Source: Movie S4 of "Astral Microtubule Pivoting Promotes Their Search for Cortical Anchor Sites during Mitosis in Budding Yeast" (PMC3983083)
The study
The authors film live Saccharomyces cerevisiae cells in mitosis at high time resolution and track the spindle and its astral microtubules, which extend from the spindle pole bodies at the spindle ends. They compare wild type with mutants lacking Kar9 (links microtubules to myosin and actin) or Num1 (cortical anchor for dynein).

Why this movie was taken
It is the wild-type example for the analysis of spindle movement relative to the mother cell, neck and bud. Microtubules are labelled with GFP-TUB1 (shown in white). In this labelling the spindle is a thick bright line and astral microtubules are thinner, dimmer lines from its ends. Single panel, spinning disc microscopy; each frame is a maximum-intensity projection of 5 slices, taken every 0.4 s. Clock in minutes:seconds, 00:00 to 06:39. Scale bar 2 µm. Cell outlines are not marked; the paper does not identify the other bright objects in the field.

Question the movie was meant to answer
How do the position, orientation and length of the spindle and its astral microtubules change over time in a wild-type cell?

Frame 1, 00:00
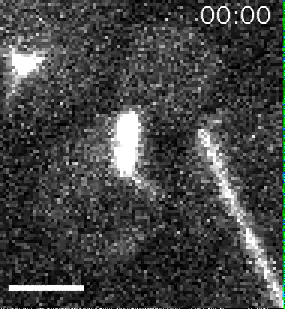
Budding yeast divides through a neck whose position is fixed before mitosis, so the cell must bring its spindle to the neck and align it along the mother-bud axis. Mitosis is closed: nuclear microtubules build the spindle between two spindle pole bodies embedded in the nuclear envelope, while astral microtubules grow from their outer faces into the cytoplasm. From other work, Kar9 links astral plus ends to myosin, which carries them along actin toward the bud, and dynein anchored by cortical Num1 pulls on microtubules sliding along the cortex. The movie asks how these contacts move, turn and lengthen the spindle when both pathways are intact.

The central cell has a short bipolar spindle, about 1.8 µm of dense GFP-tubulin, which fits metaphase or a stage just before anaphase. Unpolymerized GFP-tubulin faintly fills the cytoplasm and, averaged over time, outlines a larger mother with a dark vacuole and a rounder bud about 2.4 µm across. The spindle lies in the mother with one pole already at the neck, but tilted 30-35° from the mother-bud axis, so it has reached the neck without being aligned. The mother-side pole has an astral microtubule about 1 µm long, running obliquely to within about 0.2 µm of the mother cortex, so contact there is plausible. The bud-side pole, which sits near one side of the neck (the near side), shows no clear astral microtubule, though a short or dim one could be lost in noise. The thin bundle alongside, over 5 µm long, is probably a neighbour's elongated anaphase spindle.

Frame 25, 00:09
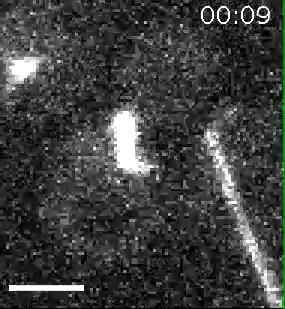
The mother-side astral microtubule pivots about its spindle pole body and shortens beside the mother cortex, so it is sampling a stretch of cortex next to the pole more than holding a firm, load-bearing contact. It swings nearly in line with the spindle at about 3 s, then almost perpendicular from 6 s onward, where its end meets the faint outline of the mother to within about 0.2 µm. Brief cortical contact is therefore plausible, but the spindle stays near 1.7 µm, tilts by only a few degrees and keeps its bud-side pole at the neck, so no strong pull is evident.

The microtubule's visible length falls from about 0.9 to 0.5 µm, mostly between 4 and 6 s. That is faster than yeast astral microtubules usually shrink (about 2 µm per minute on average in other work [PMC6754230]), and the remaining stub is brighter. It has therefore probably tilted in depth or folded along the cortex, although some shrinkage or a second microtubule could contribute. The bud-side pole still shows no clear astral microtubule.

The neighbour's bundle has a faint angled extension at its near end, probably an astral microtubule, supporting its identification as an anaphase spindle.

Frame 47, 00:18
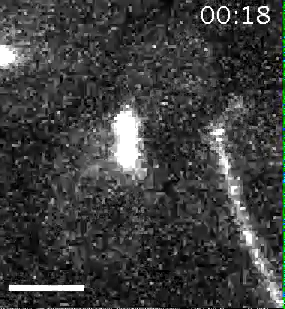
The metaphase-like spindle remains poised: it holds about 1.6 µm with no lasting turn or displacement. In other work, this steady length reflects outward motor forces balanced by cohesin-held sister chromatids. The lack of net movement suggests that no strong, sustained cortical pull is acting on it now.

The astral microtubule stays short, reduced to little more than a bulge at its pole by about 12 s and ending as a dim oblique stub of roughly 0.3-0.4 µm. Tilt in depth may still hide some of its length, but a stub this short and dim makes real shortening more likely than the previous interval did. At that length it would transmit little force unless the cortex is very close. The opposite pole still shows no convincing astral microtubule.

The neighbour's anaphase spindle bows by 18 s and keeps its faint angled extension. Flexible midzone microtubules could bend under compression or under astral pulling at the pole, but these frames cannot separate the two.

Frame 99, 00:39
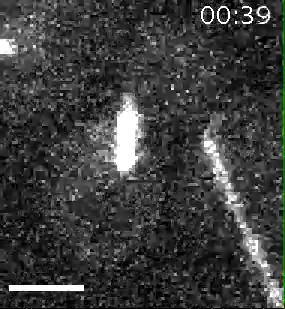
The bud-side pole, bare until now, sends a dim projection through the neck toward the bud, nearly in line with the spindle, starting as a small tip by about 28 s and reaching roughly 0.4 µm by 39 s. It is probably a newly grown astral microtubule, or one tilting into view; its dimness argues against spindle elongation, and the dense bundle stays about 1.7-1.8 µm. The mother-side pole's oblique stub fades, with only a faint, brief projection at 35 s, consistent with shortening or tilting. Visible astral sampling thus passes from the mother side to the bud side. The spindle rotates by only about 10°, slightly toward the mother-bud axis, so any cortical pull is weak or brief, and thermal motion could explain it.

The neighbour's anaphase spindle straightens by 25 s, so its bend was transient. Its visible pole then retreats about 0.25 µm, mostly between 25 and 28 s, while its astral extension pivots. Pulling from the far pole could slide the whole spindle, but that pole is out of view, so shortening remains possible.

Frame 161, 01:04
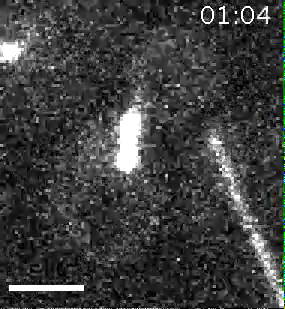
The bud-side pole's astral microtubule changes direction within seconds inside the neck and bud base, so it is probably searching without holding a lasting contact. Its axial projection shortens to a stub bent sharply sideways at 48 s. A thin, dim line then reappears, reaching roughly 0.8-0.9 µm into the bud by 56 s, and stays faint and slightly oblique through 1:04. That lengthening would need several µm per minute, faster than typical yeast microtubule growth in other work (about 1.4 µm per minute [PMC6754230]), so tilting into view probably adds to any real growth; a second microtubule is also possible. The mother-side pole shows no convincing astral microtubule, so visible contact is one-sided for the moment.

The spindle tips by up to 20° toward the mother-bud axis within about 2 s at 0:48, just as the stub bends, gives back about half by 0:51 and then holds about 25° off the axis. Some of the peak may be the bent stub merging with the spindle end. A brief lateral tug at the neck would fit, but a lasting change this small could also be thermal. Length stays near 1.7 µm, with no sign of anaphase onset.

The neighbour's astral extension largely disappears by 51 s through shortening or tilting, yet its visible pole hardly moves.

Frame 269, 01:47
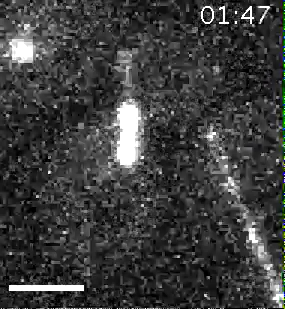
The bud-side astral microtubule finds the bud cortex: it changes from a short probe swinging through the neck to a longer microtubule lying against the bud's flank. It points into the bud, about 0.8 µm long, at 1:05-1:08, then crosses the bud base toward the far side of the neck from about 1:10 to 1:25. By 1:29 it has swung some 80-100° toward the near side and measures about 1.2 µm; that jump is too fast for growth, so it had been tilted in depth. From about 1:38 its end coincides with the near flank of the bud, and it lengthens slowly to about 1.4 µm by 1:47. Contact with the cortex is now probable, and the steadier direction suggests it stabilises the microtubule.

The spindle first slips about 0.1 µm back into the mother by 1:25, then moves about 0.2 µm toward the bud as the microtubule settles, measured against the cell outline. A weak pull would fit, though the step is small. Length holds near 1.7-1.8 µm, so the metaphase-like balance persists, and the tilt stays close to 30° from the mother-bud axis. The mother-side pole remains bare.

The neighbour's bundle becomes dimmer and patchier near its visible pole, through defocus or microtubule loss.

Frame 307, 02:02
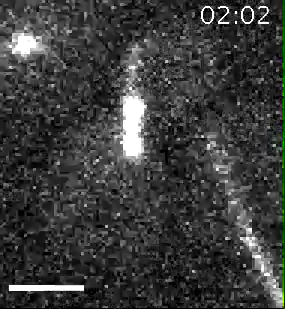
The bud-side astral microtubule now runs along the inside of the bud, and the spindle starts to move into the neck: this looks like cortical sliding. The microtubule keeps about 1.4-1.6 µm and lies along the bud's near flank, most of the time within about 0.3 µm of its outline. By 2:02 its outer part curves with the rounded bud wall, as expected if it follows the cortex. This steady lateral association favours a guided or anchored microtubule over free searching.

The spindle moves about 0.2 µm toward the bud with little rotation, so its leading pole lies about 0.3 µm beyond the neck. Both poles move together relative to the mother, whose own drift is only a few hundredths of a micrometre, so this is transport of the spindle and not cell movement. Dynein anchored at the bud cortex would pull this way in other work [PMC6080947], but Kar9-myosin transport along actin could also draw the microtubule inward, and neither motor is visible. Spindle length stays at 1.7-1.8 µm, showing no anaphase elongation, and the trailing, mother-side pole remains without a clear astral microtubule.

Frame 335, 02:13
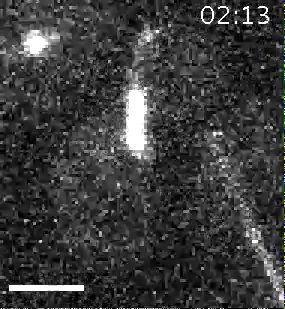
The leading, bud-side astral microtubule stays laterally engaged with the bud cortex while the spindle is drawn further through the neck. It measures roughly 1.5-1.7 µm throughout, and its end advances along the near flank to within about 0.1 µm of the outline. What looks like a hook is the microtubule following the curve of the bud wall; the bend nearly straightens around 2:09-2:11 and returns by 2:13, with a brighter end. A microtubule that keeps its length while its end and its pole both advance into the bud fits sliding along the cortex, with some growth, better than an end held at one point.

Both poles move another 0.15-0.2 µm bud-ward, mostly by 2:07, and then slow; the leading pole is now about 0.5 µm inside the bud. The movement since 1:48 averages about 15 nm per second, slow enough for a motor-driven pull. Length stays near 1.7-1.8 µm with little rotation, about 30° off the mother-bud axis, because the pull runs along the bud's flank. The trailing pole lacks a convincing astral microtubule.

The neighbour's bundle regains continuity at 2:04-2:08 and then fades again, so its earlier patchiness was probably defocus more than microtubule loss.

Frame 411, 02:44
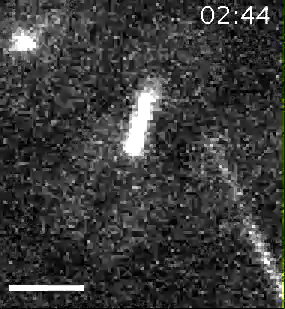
The leading astral microtubule reaches the distal part of the bud and then shrinks, ending the movement through the neck. Its end lies against the bud wall about 2.2 µm beyond the neck at 2:20, in a bud about 2.5 µm deep. From about 2:23 it shortens progressively from 1.7 µm to a 0.3-0.4 µm stub by 2:44. That loss, roughly 3 µm per minute, is within the range of yeast astral shrinkage in other work (2.0 ± 1.4 µm per minute [PMC6754230]), and its steadiness favours real shortening over tilt. In other work, Num1 at the bud tip stops sliding by capturing the plus end and triggering its shrinkage [PMC6080947]; the place and order fit, though Num1 is not visible here.

The spindle does not follow the shrinking end. After a last step of about 0.1 µm by 2:20 it holds, its leading pole about 0.6 µm inside the bud, then from about 2:31 it slips back, by about 0.1 µm at the leading pole and 0.25 µm at the trailing pole. A held, depolymerizing end should have reeled the pole further in, so the end probably let go.

From about 2:33 the spindle turns roughly 10° toward the mother-bud axis, its leading pole leaving the bud's flank, as expected once the lateral restraint is lost. Length is still about 1.8 µm, and the trailing pole is still bare.

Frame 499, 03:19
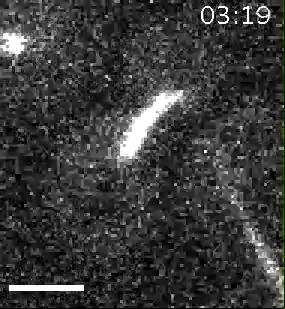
The spindle has probably entered anaphase, the first sustained lengthening in this movie. From about 1.8 µm at 2:40 it grows steadily to 2.0 µm by 3:00 and 2.2 µm by 3:13, close to 0.6 µm per minute. In other work cohesin cleavage at this point lets midzone motors slide interpolar microtubules apart [PMC5192431]. The leading pole stays about 0.5 µm inside the bud while the trailing pole backs about 0.3 µm into the mother, so elongation pushes the spindle across a neck it already spans. It still lies about 20° off the mother-bud axis. Tilt in depth could add some length, so further elongation must confirm this.

At 3:18-3:19 the spindle swings about 30° in under 2 s and bends inside the neck, its leading end whipping toward the far side of the bud base. The leading tip moves about 0.7 µm, over 400 nm per second, far faster than yeast dynein walks in other work, so a motor stepping along a microtubule cannot set this speed. Sudden release of strain, or a bend as the lengthening spindle is squeezed in the neck, fits better. The tapered, curved tip probably includes an astral microtubule swung sideways, which would exaggerate the bend. The mother and bud do not turn, so this is not cell rotation.

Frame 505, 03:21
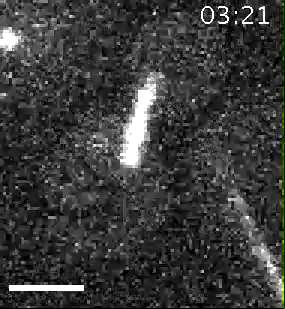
The sideways deflection of the spindle releases, because the anaphase spindle swings back and straightens within about 2 s. It recovers roughly 25° of the previous turn, with about 15° by 3:20 and a slower remainder, returning to about 17° off the mother-bud axis. Most of this travel is at the leading end inside the bud, about 0.7-0.8 µm including the swinging tip, while the trailing pole in the mother shifts only 0.2-0.3 µm. Fast, decelerating recovery fits elastic recoil of a stiff microtubule bundle once a lateral load lets go. Movement during the z-stack may have exaggerated the bend. The turn was thus a transient excursion, not lasting reorientation.

The straight, dense spindle spans about 2.2-2.3 µm, the same as just before the excursion, so no length was lost or gained. A dim tip beyond it at the leading pole, in line with the spindle, is probably a short astral microtubule; none is clear at the trailing pole.

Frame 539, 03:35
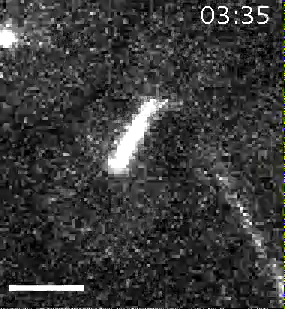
The leading pole's astral microtubule is swinging in the bud base, and the spindle is turning into line with the mother-bud axis. The microtubule extends almost axially at 3:24, is barely visible at 3:26, lies sideways toward the far side of the bud base at 3:31, is axial again at 3:32 and is hooked to the far side, about 0.5 µm long, by 3:35. From about 3:33 the spindle turns 15-20°, bringing it to within a few degrees of the axis for the first time, with the leading pole moving to the far side and the trailing pole about 0.3 µm the other way. The mother and bud outlines stay still. A lateral pull toward the far wall next to the neck, perhaps by cortical dynein, could pivot the spindle, but contact is not resolved.

The whole spindle also slides about 0.2-0.3 µm back into the mother: the trailing pole moves from about 1.5 to 1.8 µm behind the neck and the leading pole from about 0.75 to 0.5 µm inside the bud. Nothing visible on the mother side pulls it, so loss of bud-ward pull, or a push from the short leading microtubule, would fit. The dense bundle measures about 2.2-2.3 µm throughout, so elongation pauses, and it remains longer than the earlier 1.8 µm, which supports anaphase onset. The trailing pole shows no clear astral microtubule.

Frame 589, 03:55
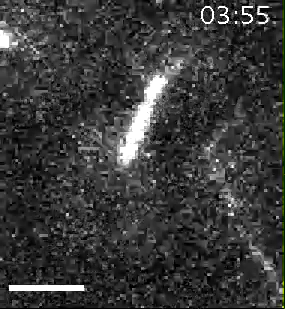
The spindle has resumed lengthening and then lunges into the bud, which strengthens the case for early anaphase. The dense bundle holds near 2.2 µm until about 3:42 and reaches about 2.5 µm by 3:52; overlap with an astral microtubule at the leading tip may exaggerate the speed of that gain.

The leading pole advances from about 0.45 to 1.0 µm inside the bud while the trailing pole holds until about 3:50, then follows by about 0.3 µm by 3:55. Midzone sliding alone should separate the poles without favouring a direction, so the trailing pole's advance shows that the whole spindle is also being moved bud-ward, while the cell outline stays put. A pull on the bud side would do this.

The leading astral microtubule swings from its sideways hook to a short axial tip by 3:45-3:52, ending as an oblique line of about 0.6 µm. It points into the middle of the bud, its end about 1 µm from the nearest side wall in projection, so it could be pulling only if it reaches the upper or lower cortex; motion of the nucleus through the neck without this microtubule remains possible. The spindle swings about 12° back from the axis at 3:42-3:44 and then lies about 8° off it. The trailing pole remains bare.

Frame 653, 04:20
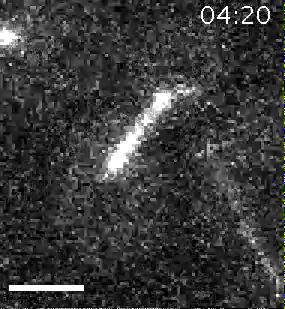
The spindle's bud-ward lunge peaks and is undone, so it shuttles through the neck while only slowly lengthening. It advances until about 3:57, then slides back by about 0.65 µm at the trailing pole by 4:12, more than it had gained, while mother and bud stay still. Release of a bud-side pull, with recoil of the nucleus through the narrow neck, would fit. The leading astral microtubule is nearly axial, 0.5-0.7 µm long, and ends well short of the bud's side walls in projection, so pushing by it is not well supported.

That microtubule becomes a stub by 4:16 and at 4:20-4:21 lies sharply sideways, about 0.8-0.9 µm long, along the far side of the bud base beside the neck. Within about 2 s the leading pole swings about 0.3 µm the same way and the spindle turns 10-15°, crossing the mother-bud axis. The microtubule's end is now within about 0.2 µm of the bud outline, so cortical contact is plausible, but the swing is too fast for dynein stepping alone.

The dense spindle grows slowly from about 2.55 to 2.7 µm, supporting early anaphase. A brighter knob marks the leading pole, with a thinner stretch just behind it at 4:20. Short kinetochore microtubules at the pole and fewer interpolar microtubules beyond the overlap would give this pattern, although defocus could contribute. A faint tip at the trailing pole may be a short astral microtubule.

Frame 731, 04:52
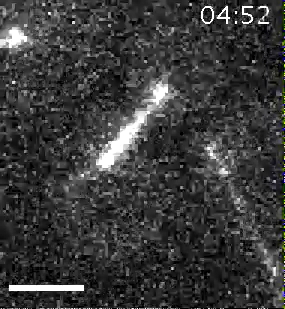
The leading pole's astral microtubule lies along the wall of the bud base for about 25 s, so the cortex is probably holding or guiding it. It reaches about 1 µm, runs from the pole just inside the neck toward the far flank of the bud, and its end stays within about 0.2 µm of the bud outline. It swings slightly back toward the neck by 4:36, shortens to about 0.7 µm by 4:46 and is no longer visible sideways at 4:49-4:52. Shrinkage and detachment would fit, though it may have swung into line with the spindle.

While it is in place the spindle is held about 10-14° past the mother-bud axis, its leading pole drawn to the far side of the neck, and it turns back only a few degrees when the microtubule is lost. The leading pole then moves about 0.1 µm further into the bud, consistent with release from a lateral hold.

Elongation continues slowly, from about 2.7 to 2.85-2.9 µm. The leading knob separates from the rest of the bundle as the thin stretch behind it widens, which fits a small cluster of kinetochore microtubules at the pole drawing away from the interpolar overlap. The trailing pole's small axial tip gives way to a dim, oblique line near 1 µm at 4:52, probably an astral microtubule reaching into the mother, so both poles may now be able to sample the cortex.

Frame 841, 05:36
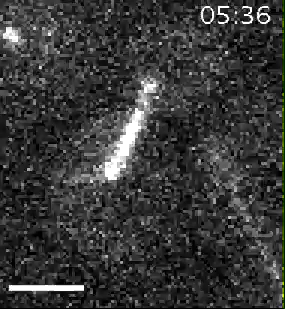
Both poles now carry astral microtubules at times, so the spindle can be steered from the bud and from the mother. The trailing pole's microtubule continues obliquely in the mother until about 5:03, and at 5:06-5:07 the trailing end has a short, bright hook toward the near side of the mother. The leading pole's microtubule also reappears sideways along the far side of the bud base between about 4:54 and 5:10. With both present the spindle tilts to about 13° past the mother-bud axis; both side projections fade by 5:13 and the spindle turns back to within 5°, as expected if brief, opposed lateral contacts let go.

From about 5:15 a dim line about 1 µm long points sideways from the trailing pole, but it swings nearly axial at 5:30 before lying sideways again by 5:36, and its visible end stops short of the mother's wall, so it is probably searching and not guided. At 5:35-5:36 the spindle turns another 10° or so, its leading pole moving to the near side while the trailing pole moves away from its own microtubule. Pulling by that microtubule is therefore unlikely.

Length creeps from about 2.87 to 2.95 µm, so elongation is very slow. The thin stretch behind the leading knob persists, which favours a real difference in microtubule number there over momentary defocus.

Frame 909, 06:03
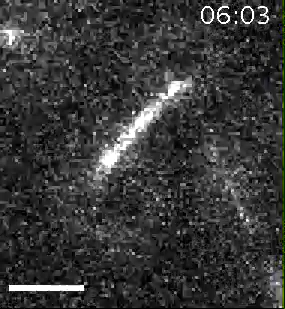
The leading pole whips across the bud base again, swinging the anaphase spindle through the mother-bud axis. The spindle first wavers within about 10° of the axis, while the trailing pole's astral microtubule swings between axial and sideways, reaching about 0.9 µm at 5:53. By 5:58 the spindle leans about 11° to the near side of the bud, its leading tip bent that way. Between 6:00 and 6:03 it turns about 22° to the far side, with the tip now curving in the direction of movement. The leading pole travels nearly 0.8 µm in 3 s, the trailing pole only 0.3 µm, and the cell outline does not turn.

An end-specific force fits, but about 240 nm per second exceeds typical yeast dynein stepping in other work, so release of the opposing near-side deflection probably drives much of the swing. Like the one at 3:19, it is a fast jerk and not a slow haul. The trailing microtubule is a short axial stub from 5:58; its loss of side contact could have freed this pole to pivot.

The spindle lengthens slightly, to about 3.0-3.1 µm, so slow anaphase elongation continues. Its leading pole is now about 1.1 µm inside the bud and its trailing pole about 2 µm behind the neck.

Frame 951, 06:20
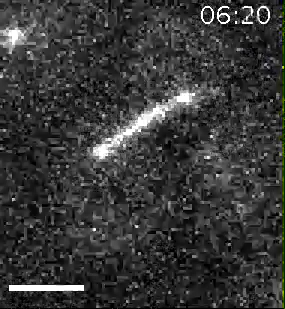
The spindle is probably being turned by a slower, sustained pull on its leading pole, which better fits a processive motor than the abrupt swings earlier. It first recoils about 5° by 6:06, then rotates steadily by nearly 20° to the far side of the bud. This carries it past alignment, to about 22-25° on the far side of the mother-bud axis. The leading pole moves about 0.6 µm across the bud and the trailing pole about 0.4 µm the opposite way in the mother. That leading-pole speed, near 45 nm per second, is plausible for yeast dynein in other work.

The leading tip stays bent toward the turn from 6:08, and by 6:20 a dim astral line continues about 0.7 µm beyond it to the far wall of the bud. It is in the right place to transmit such a pull, and its end is close to the bud outline, though the motor is not visible. The trailing pole also advances about 0.35 µm toward the neck, so the spindle is drawn bud-ward as it turns. The trailing pole's short axial microtubule fades after 6:06, so it offers little visible counterforce.

The dense spindle measures about 3.1 µm, slightly longer than before. Its thin stretch near the leading pole lets it bend there. The neighbour's bundle is now faint.

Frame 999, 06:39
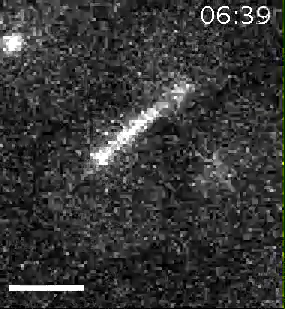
The sustained pull on the leading pole has probably ended, because the anaphase spindle holds its far-side tilt until about 6:28 and then turns back about 10° by 6:32. The leading pole travels about 0.35 µm away from the bud wall it had been drawn toward, and the trailing pole only 0.1-0.2 µm. The spindle also slips about 0.2-0.3 µm back toward the mother at its trailing end.

The leading astral microtubule still points toward the far wall of the bud at 6:28-6:29 while the pole begins to move away. It therefore cannot be pulling effectively then; pushing against the cortex or elastic recoil fits better. By 6:32 only a short tip remains, from shrinkage or tilt. A dim line about 0.6 µm long at the trailing pole may be another astral microtubule.

The spindle ends at about 3.2 µm, nearly twice its length before anaphase. Its tubulin is now bright at both poles and in the middle, with a clear thin stretch behind the leading pole and a weaker one ahead of the trailing pole. This fits kinetochore microtubules at the poles and an interpolar overlap in the centre, as expected in anaphase. The recording stops with the spindle across the neck, its leading pole about 1.2 µm into the bud, its trailing pole about 2 µm inside the mother, and about 15° past the mother-bud axis.

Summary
Astral microtubules join the spindle poles to the cell cortex, where Kar9-myosin and Num1-anchored dynein are known to act, while nuclear microtubules set spindle length. Faint cytoplasmic GFP-tubulin outlines mother, neck and bud. At first a metaphase-like spindle of 1.7-1.8 µm lies in the mother, one pole at the neck, tilted 30-35° from the mother-bud axis. Its mother-side astral microtubule is lost within about 20 s, and the bud-side pole then probes through the neck. From about 1:38 its microtubule lies along the bud's flank, and the whole spindle moves about 0.5 µm bud-ward by 2:20, which fits sliding along the cortex. The microtubule end nears the bud tip, shrinks by 2:44, and the spindle slips back.

From about 2:40 the spindle lengthens across the neck, to about 2.2 µm by 3:13 and 3.2 µm at the end, probably anaphase. It shuttles through the neck, lunging bud-ward by 3:57 and sliding back by 4:12. Its leading pole is swung and released repeatedly, fast near 3:19, 4:20 and 6:03, slowly from 6:06 to 6:20. The trailing pole shows a clear astral microtubule from 4:52, intermittently. The motors are not visible.

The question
The movie answers this well in projection. The leading pole goes from the neck (0:00) to about 0.6 µm inside the bud (2:20) and 1.2 µm (6:39), while the trailing pole stays in the mother, about 1 µm behind the neck at 2:20 and 2 µm at the end. Orientation goes from about 35° on one side of the mother-bud axis, through alignment near 3:36, to 22-25° on the other side at 6:20 and about 15° at 6:39. Length rises from about 1.75 µm (1:00) to 2.5 µm (3:52), 2.9 µm (4:52) and 3.2 µm (6:39), at about 0.6 µm per minute at onset and 0.25 µm per minute after 4:00; merged astral tips and tilt in depth add uncertainty. Astral microtubules range from stubs to about 1.7 µm, mostly at the bud-side pole, and change direction within seconds unless they lie along the cortex. Bleaching hides faint ones late.

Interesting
1. The spindle enters the bud before it is aligned and before anaphase, with its astral microtubule along the bud wall (1:38-2:20), and stops when the microtubule end reaches the distal bud and shrinks. In other work lateral Num1 supports sliding, and Num1 at the bud tip captures plus ends and halts it [PMC6080947]. In the paper's num1Δ movie the spindle lengthens to about 4 µm yet stays in the mother with one pole at the neck, which agrees. Confidence is moderate for sliding, low for the motor. Imaging Num1 or dynein with tubulin, and laser cutting this microtubule, would test it.

2. The leading end recoils about 25° in 2 s after 3:19, and swings about 0.8 µm in 3 s near 6:03. These speeds exceed dynein stepping, so stored elastic strain in a spindle held at the neck is likely, unlike the slow turn at 45 nm per second by 6:20. Confidence is moderate. Pole and cortex markers, with *num1* and dynein mutants, would separate pulling from release.

3. Elongation is slow: the num1Δ spindle, filmed the same way, lengthens at roughly 0.6 µm per minute. A thin stretch behind the leading pole, with a weaker one near the trailing pole, leaves bright poles and a bright centre, as an anaphase overlap should. Slowness could reflect an early phase, resistance at the neck, or light damage. Confidence is moderate for anaphase, low for the cause. Markers for poles (Spc42), midzone (Ase1) and chromosomes, with less illumination, would decide.

